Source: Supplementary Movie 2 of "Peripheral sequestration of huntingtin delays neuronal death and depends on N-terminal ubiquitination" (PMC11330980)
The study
The authors express the exon 1 fragment of human mutant huntingtin in rat cortical neurons in culture and image the same cells for weeks, to follow where the protein is, how its distribution changes, and how the neurons fare.

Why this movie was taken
It gives a closer look at the huntingtin signal in one neuron over days. Newborn rat cortical neurons were infected at day 12 in culture with a lentivirus encoding Htt134Q:EGFP (exon 1 with 134 glutamines, lysines 6 and 9 not mutated) and mCherry, separated by a T2A self-cleaving peptide. Green is Htt134Q:EGFP; red is mCherry, which shows cell shape but labels axons, especially distant ones, only weakly. Overlap looks orange or yellow. Single panel, confocal, slow perfusion, about 35-36 °C. The movie is described as a 7-day segment at 2-hour intervals; imaging in these experiments began 8 days after infection, but the segment's starting time is not given. No clock or scale bar is seen in the first and last frames.

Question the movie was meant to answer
Where is the huntingtin signal relative to the mCherry-labelled neuron, and how, if at all, do its distribution and position change over days?

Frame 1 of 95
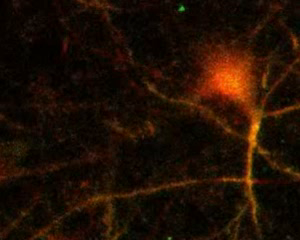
A rat cortical neuron is making two proteins from one viral transcript. T2A separates them during translation, so Htt134Q:EGFP and mCherry start out in roughly equal numbers, and any later mismatch between them reflects differences in folding, transport or turnover. mCherry is soluble and fills the cell body and dendrites. Exon 1 huntingtin also begins soluble, but from other work a 134-glutamine stretch is known to favour self-assembly, while chaperones, the proteasome and autophagy work against it. The movie follows whether the fragment stays dissolved, gathers into inclusions, or moves elsewhere.

For now the neuron appears structurally intact, with a rounded soma giving rise to a thick dendrite that divides into smooth, continuous branches without obvious beading. Htt134Q:EGFP is mostly diffuse and shares the mCherry-filled space. The soma is proportionally richer in mCherry and the thick dendrite in EGFP, although the soma lies out of focus, so a small inclusion there could be missed. No dominant inclusion is evident.

A few compact EGFP spots, the brightest well away from the soma, have no visible mCherry around them. They could be aggregated huntingtin in axons too thin to show mCherry, material outside neurons or inside another cell, or debris; one frame cannot decide.

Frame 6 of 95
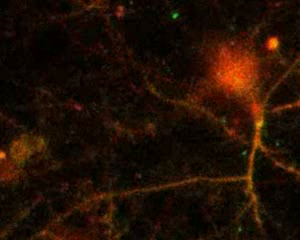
Over about eight hours the neuron keeps its soma and main dendritic tree, and most Htt134Q:EGFP remains spread through the mCherry-filled cytoplasm, so no dominant inclusion has nucleated in view. The balance of the two proteins in soma and dendrites varies only as much as it does from frame to frame, which gives no sign that soluble huntingtin is being lost.

A round body carrying both proteins appears beside the soma about four hours before the current frame and stays. Because it contains mCherry, it is cytoplasm rather than a bare aggregate: perhaps a swollen neurite, a shed fragment or part of another cell. A short process nearby disappeared just beforehand, but a link is unproven. Far from the soma, a larger irregular patch with both proteins moves in and changes shape every two hours, with a bright two-protein particle near it. A motile phagocyte loaded with neuronal material, probably microglia, would behave this way.

The bright mCherry-free EGFP spot persists and shifts slightly relative to the dendrites. Smaller EGFP spots on and beside the dendrite change places, which suggests mobile material, though identities cannot be followed at two-hour sampling.

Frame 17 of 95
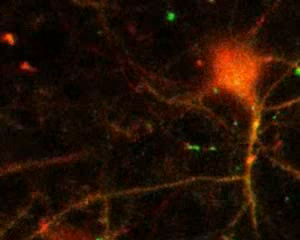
Over about 22 hours the neuron keeps its soma and branches, and its Htt134Q:EGFP still shares the mCherry-filled cytoplasm without forming a dominant inclusion. The soma dims and then recovers, while its share of EGFP hardly moves, so focus probably explains this better than changing protein levels.

The main change is a thin line between the dendrites. It appears about four hours before the current frame, where little signal was seen before, and already carries mCherry as well as EGFP; the EGFP then gathers into brighter, separate spots in a row. A thin labelled neurite with huntingtin collecting inside it fits best, newly grown or newly in the imaged plane, although passing particles could add to the row. The long-lived isolated spot now looks larger and brighter, and another compact body has appeared beside a side branch. Aggregate growth or arrival from elsewhere could explain these, and neither spot's origin is visible.

The round two-protein body beside the soma stays a few more hours and is then gone between two frames. The irregular far patch leaves at about the same time. Other two-protein bodies come and go, perhaps as debris or carried by microglia.

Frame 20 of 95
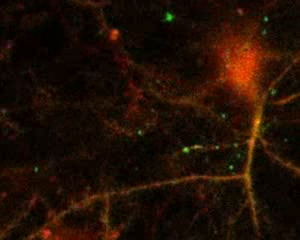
Htt134Q:EGFP is gathering unevenly along a very thin neurite beside the thick dendrite. Over these six hours the row of spots becomes one bright, round spot at the far end, trailed by a short streak and weaker spots reaching back toward the dendrite. A faint mCherry thread links them, while no thread is visible beyond the bright spot, so the aggregate may sit near the tip of the process. The thread could be an axon, which mCherry labels poorly, or a fine branch; whether it joins the dendrite or crosses it is unclear. Small aggregates merging or being transported would both fit, but two-hour sampling cannot tell them apart.

The compact EGFP body on the side branch disappears within two hours of its last sighting, so it probably moved or left the imaged plane. The isolated spot persists. The dendrites remain continuous with diffuse huntingtin, and the soma's dimmer, blurred outline probably reflects focus.

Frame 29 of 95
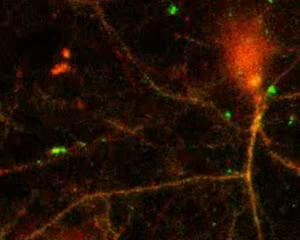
Huntingtin rides outward near the leading end of a thin neurite that appears to be growing. For about twelve hours its bright EGFP spot hovers beside the main dendrite, briefly gaining short two-protein side projections like those of a growth cone. It then stretches into a streak and moves nearly three soma widths away in the last six hours. Each frame catches it farther along one path, with a mCherry thread and small EGFP spots strung out behind it where no thread was visible before. Motor transport along a process coming into view could look similar. Farther out, the body runs onto the line of a neurite that was already faintly labelled.

Another mCherry-free body appears about twelve hours ago, soon lies beside an upper dendrite, and shifts toward its base. Local seeding cannot be assumed, since it was first seen farther out.

A round body carrying both proteins sits beside the dendrite, then at the soma's base. A similar one lies across the dendrite for one frame before one is back at the base. Such jumps would suit a phagocyte carrying neuronal debris better than a fixed swelling. The neuron keeps its soma and dendrites, with huntingtin there still largely diffuse.

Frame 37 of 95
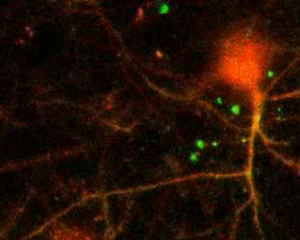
The outward journey of the leading huntingtin body reverses, while the neuron's own fragment stays mostly diffuse with no dominant inclusion. Over 16 hours the distant EGFP body first shifts farther out, then comes back along the same path to within about a soma's width of the main dendrite, nearly stopping in the last two hours. While it is far out, a thin mCherry thread can be traced between it and the main dendrite; once it has returned, the outer stretch of that thread is no longer visible. A process that extended and then retracted with an aggregate near its tip explains this most simply, although an aggregate hauled back through a thread leaving focus remains possible. Smaller EGFP spots lie along the thread, so other cargo uses it too.

Two other bodies cross dendrites from the opposite side, one at the base of the main dendrite and one at the lower fork. Crossing rather than following the shafts suggests they lie in overlying axons or other cells; opposing directions argue against stage drift.

The two-protein body leaves the soma's base, separates from its edge and vanishes within two hours, which favours a mobile phagocyte or its cargo over a swelling.

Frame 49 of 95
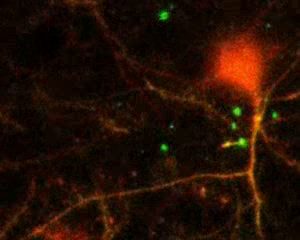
Over this day the compact huntingtin bodies are shuttling and pausing rather than simply accumulating. The one that had crossed the lower fork turns back and reaches the lower dendrite in about six hours. It then draws off and touches the shaft again twice over about ten hours, and finally travels about a soma's width outward in the last eight. Repeated short reversals like these would suit an aggregate pulled by opposing motors along a thin axon, although a body carried by another cell remains possible.

A second body, the one that returned along the thin neurite, moves on to the main dendrite and stays beside it. It appears alternately single and double, so two aggregates may touch and part without lasting fusion, though motion during exposures could mimic this. It finally gains a tail carrying both EGFP and mCherry, which would fit a labelled thin neurite, or a second particle arriving.

The large body below the soma swings up to the dendrite's edge about four hours ago and has since drawn back, so it does not enter visibly. The neuron keeps its soma and main branches, with huntingtin still largely diffuse and no dominant inclusion in view.

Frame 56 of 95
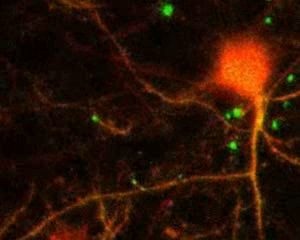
Huntingtin bodies keep moving and pausing outside the mCherry-filled tree, and one now gives a clearer track. The body that had reversed away from the lower dendrite continues outward, reaches one end of a short curved neurite within four hours and the other end within six, then parks there for about eight. Moving between the ends of a labelled process favours motor-driven transport in or alongside a thin neurite, though a parallel axon would look the same.

The two-protein tail beside the main dendrite is gone in two hours, favouring a passing particle over the labelled neurite suggested earlier. A similar streak then lies obliquely across the lower dendrite, rounds up and leaves; its identity with the tail is unproven, and its angle suggests crossing.

The large body below the soma and its smaller neighbour change relative position but stay separate, arguing against ready fusion. More bodies gather on the main dendrite's far side. The soma's edge sharpens, probably from focus, and still shows no inclusion, with huntingtin there diffuse.

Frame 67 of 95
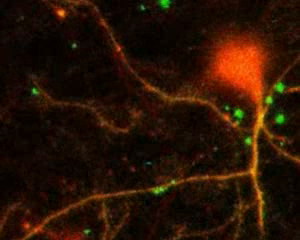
Huntingtin bodies keep to thin paths, and the best-tracked one now has a visible route. It runs outward from the curved neurite within four hours, drifts partway back, then turns outward again. mCherry later shows a continuous process along this path, strengthening the case for bidirectional transport in or alongside a neurite. That process brightens along its whole length together rather than behind an advancing tip, so better labelling or focus explains its appearance better than outgrowth.

On the main dendrite's far side, three neighbouring bodies draw together and give way to one larger, brighter body about 14 hours ago. Within six hours it is smaller, with a separate body nearer the soma. The aggregates probably touched and parted, so size alone is poor evidence of growth. Another body has stayed beside the dendrite's base for about 14 hours.

EGFP also lingers at the lower dendrite, changing from a crossing streak to a brighter row of spots along the shaft. It could lie in a contacting axon or the dendrite itself. The soma's balance of EGFP and mCherry is back where it stood at the start of this interval, and no inclusion is visible there.

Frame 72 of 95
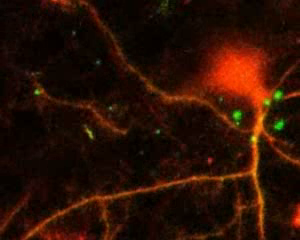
Huntingtin cargo is on the move again around an intact neuron. Most of the EGFP lingering on the lower dendrite leaves within two hours and travels steadily toward the curved neurite, often stretched along its path. It had therefore paused rather than settled, which favours cargo in a crossing axon. The best-tracked body makes another outward trip and is back within about six hours, fitting bidirectional transport. Another body shifts from beside the main dendrite to overlap it, then stays about four hours; overlap does not prove entry.

Diffuse EGFP in the soma and dendrites drops against mCherry in the last four hours, which at first sight could mean soluble huntingtin being drawn into an inclusion or cleared. The EGFP background outside the neuron falls at the same time, and the isolated long-lived body, far from this cell, fades almost completely in place while bodies beside the main dendrite stay bright. A small change in the imaged plane, perhaps with weaker detection, explains all of these together, so the fall says little about huntingtin in this neuron. No inclusion is seen in the soma, and the branches remain continuous.

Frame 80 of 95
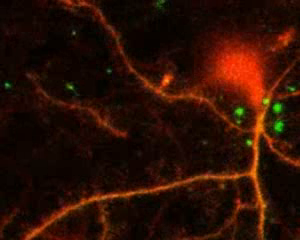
Compact huntingtin bodies are still being carried past this neuron rather than collected by it. The body that overlapped the main dendrite slips off within two hours, waits beside it for about eight, then returns to its edge, so overlap was contact or crossing, not entry. On the far side, the body nearer the soma moves along the dendrite toward its neighbour, mostly about six hours ago; a gap about one body wide still separates them.

The EGFP streak heading for the curved neurite reaches it within two hours and pauses about eight. A similar streak then appears beyond it and rounds up partway back. If it is the same aggregate, it crossed the neurite, favouring a separate thin axon as its track.

A small spot at the soma's edge is visible for some six hours, sharp against the blurred soma, so it probably lies in another plane and is not a somatic inclusion. Diffuse EGFP stays low against mCherry in the dendrites, and the isolated distant body stays almost invisible apart from a brief partial return when the soma's EGFP also rises, so the imaged plane probably remains shifted. Irregular mCherry-rich bodies nearby come and go, perhaps phagocytes or debris.

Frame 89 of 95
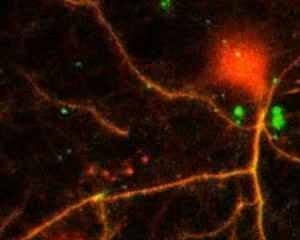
Huntingtin bodies are using this region as a corridor. One crosses the curved neurite within two hours, with a thin mCherry thread visible ahead of it toward the lower dendrite, which supports a fine labelled process as its track. It reaches that dendrite about six hours ago, stretches along the shaft and moves away from the soma to a branch point. Following the shaft could mean entry, but an axon running against the dendrite would look the same. A second body follows a similar inward route, then parks at the curved neurite for about twelve hours.

The two far-side bodies finally touch about ten hours ago and soon look like one, yet two lobes show again now, so contact is clear but fusion is not.

A cluster of mCherry-rich bodies shifts and scatters toward the lower dendrite. Phagocyte compartments would fit, since acid dims EGFP more than mCherry; neurite fragments remain possible.

EGFP returns in the soma, the dendrites, the background and the isolated distant body within a single two-hour step. So wide a return points to a restored imaged plane or detection rather than renewed synthesis in this neuron. Sharp specks over the blurred soma probably lie in another plane.

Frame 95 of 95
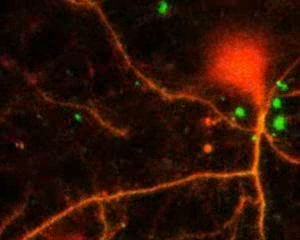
The huntingtin bodies end this roughly week-long segment still travelling and still separable, while the neuron's own fragment remains visibly diffuse in soma and dendrites. The far-side pair looks like one body for about four hours, shows two lobes again four hours ago, and is clearly two bodies two hours later, when another appears farther along the upper branch. Contact without lasting fusion now fits best, though overlap in depth could look similar.

EGFP at the lower branch point is gone within two hours, so it was probably passing in an adjacent axon rather than settling in the dendrite. The body parked at the curved neurite starts inward only in the last two hours. Sharp specks over the soma shift toward the dendrite base and vanish, unlike a fixed somatic inclusion.

Bodies carrying both proteins still appear and scatter, perhaps in phagocytes. The soma and main branches remain intact, with no dominant inclusion visible; the blurred soma could still hide a small one, and the origin of the travelling huntingtin remains unseen.

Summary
One transcript supplies this neuron with soluble mCherry and aggregation-prone Htt134Q:EGFP. Over about 186 hours its soma and main dendrites stay intact, and EGFP remains diffuse in them without a visible dominant inclusion, although the soma is blurred. The EGFP share ends modestly lower (EGFP to mCherry in the soma from about 0.33 to 0.24, in the main dendrite from 0.57 to 0.50). This comes mainly from mCherry building up, about threefold in the lower dendrite, while diffuse EGFP holds or rises. A sharper dip between about 140 and 170 hours also dims the background and an isolated distant body, so it reflects the imaged plane or detection.

Meanwhile compact EGFP bodies lacking matching mCherry increase from two or three to about seven to eleven, and grow larger. By 36 hours EGFP gathers on a thin neurite. Over the next 34 hours its brightest body moves nearly three soma widths out and back, with a mCherry thread behind it that is no longer seen on the outer stretch after its return. Later bodies travel, pause and reverse on thin paths, probably in axons, and several linger around the base of the main dendrite. They touch without proven fusion, and their cells of origin remain unseen.

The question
The movie answers this partly. Htt134Q:EGFP starts mostly within the mCherry-labelled soma and dendrites (frame 1) and stays diffuse there to the end. Compact bodies accumulate outside the labelled profile, many beside the main dendrite (frames 49, 67 and 95). They change position over hours to days, some along faint mCherry processes (frames 20-37, 49-72 and 80-89). Positions and timing are clear. The compartment is less so: weak mCherry cannot always separate thin axons from extracellular material or other cells. Nor does the movie show that the bodies left this neuron or drained its diffuse huntingtin. In the study's 22-day movie of another neuron, cytosolic EGFP does disappear as puncta become numerous; this segment catches no such loss.

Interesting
First, a huntingtin body seems to ride near the tip of a process that extends and then retracts (frames 26-37). The mCherry thread behind it makes me moderately confident; a thread drifting through focus could mimic this. A membrane label, growth-cone markers and imaging every few minutes would test it.

Second, a body travels out and back near the curved neurite (frames 49-72), along a process that does not itself seem to grow. Opposing motors could pull the aggregate or an organelle carrying it. In other cortical neurons, added huntingtin exon 1 fibrils move efficiently in the retrograde direction and only marginally in the anterograde (PMC4789229). I am moderately confident of bidirectional travel, less so of identity between frames. Faster imaging with kinesin or dynein inhibition would test it.

Third, bodies collect beside the base of the main dendrite and on its far side touch, look single, then separate (frames 59-67 and 84-95). Contacts with incoming axons may hold them, and membranes or solid surfaces may prevent fusion, but overlap in depth remains possible. The clustering is fairly certain, its cause is not. Synaptic and glial markers, fast three-dimensional imaging and photoconvertible huntingtin could distinguish these.

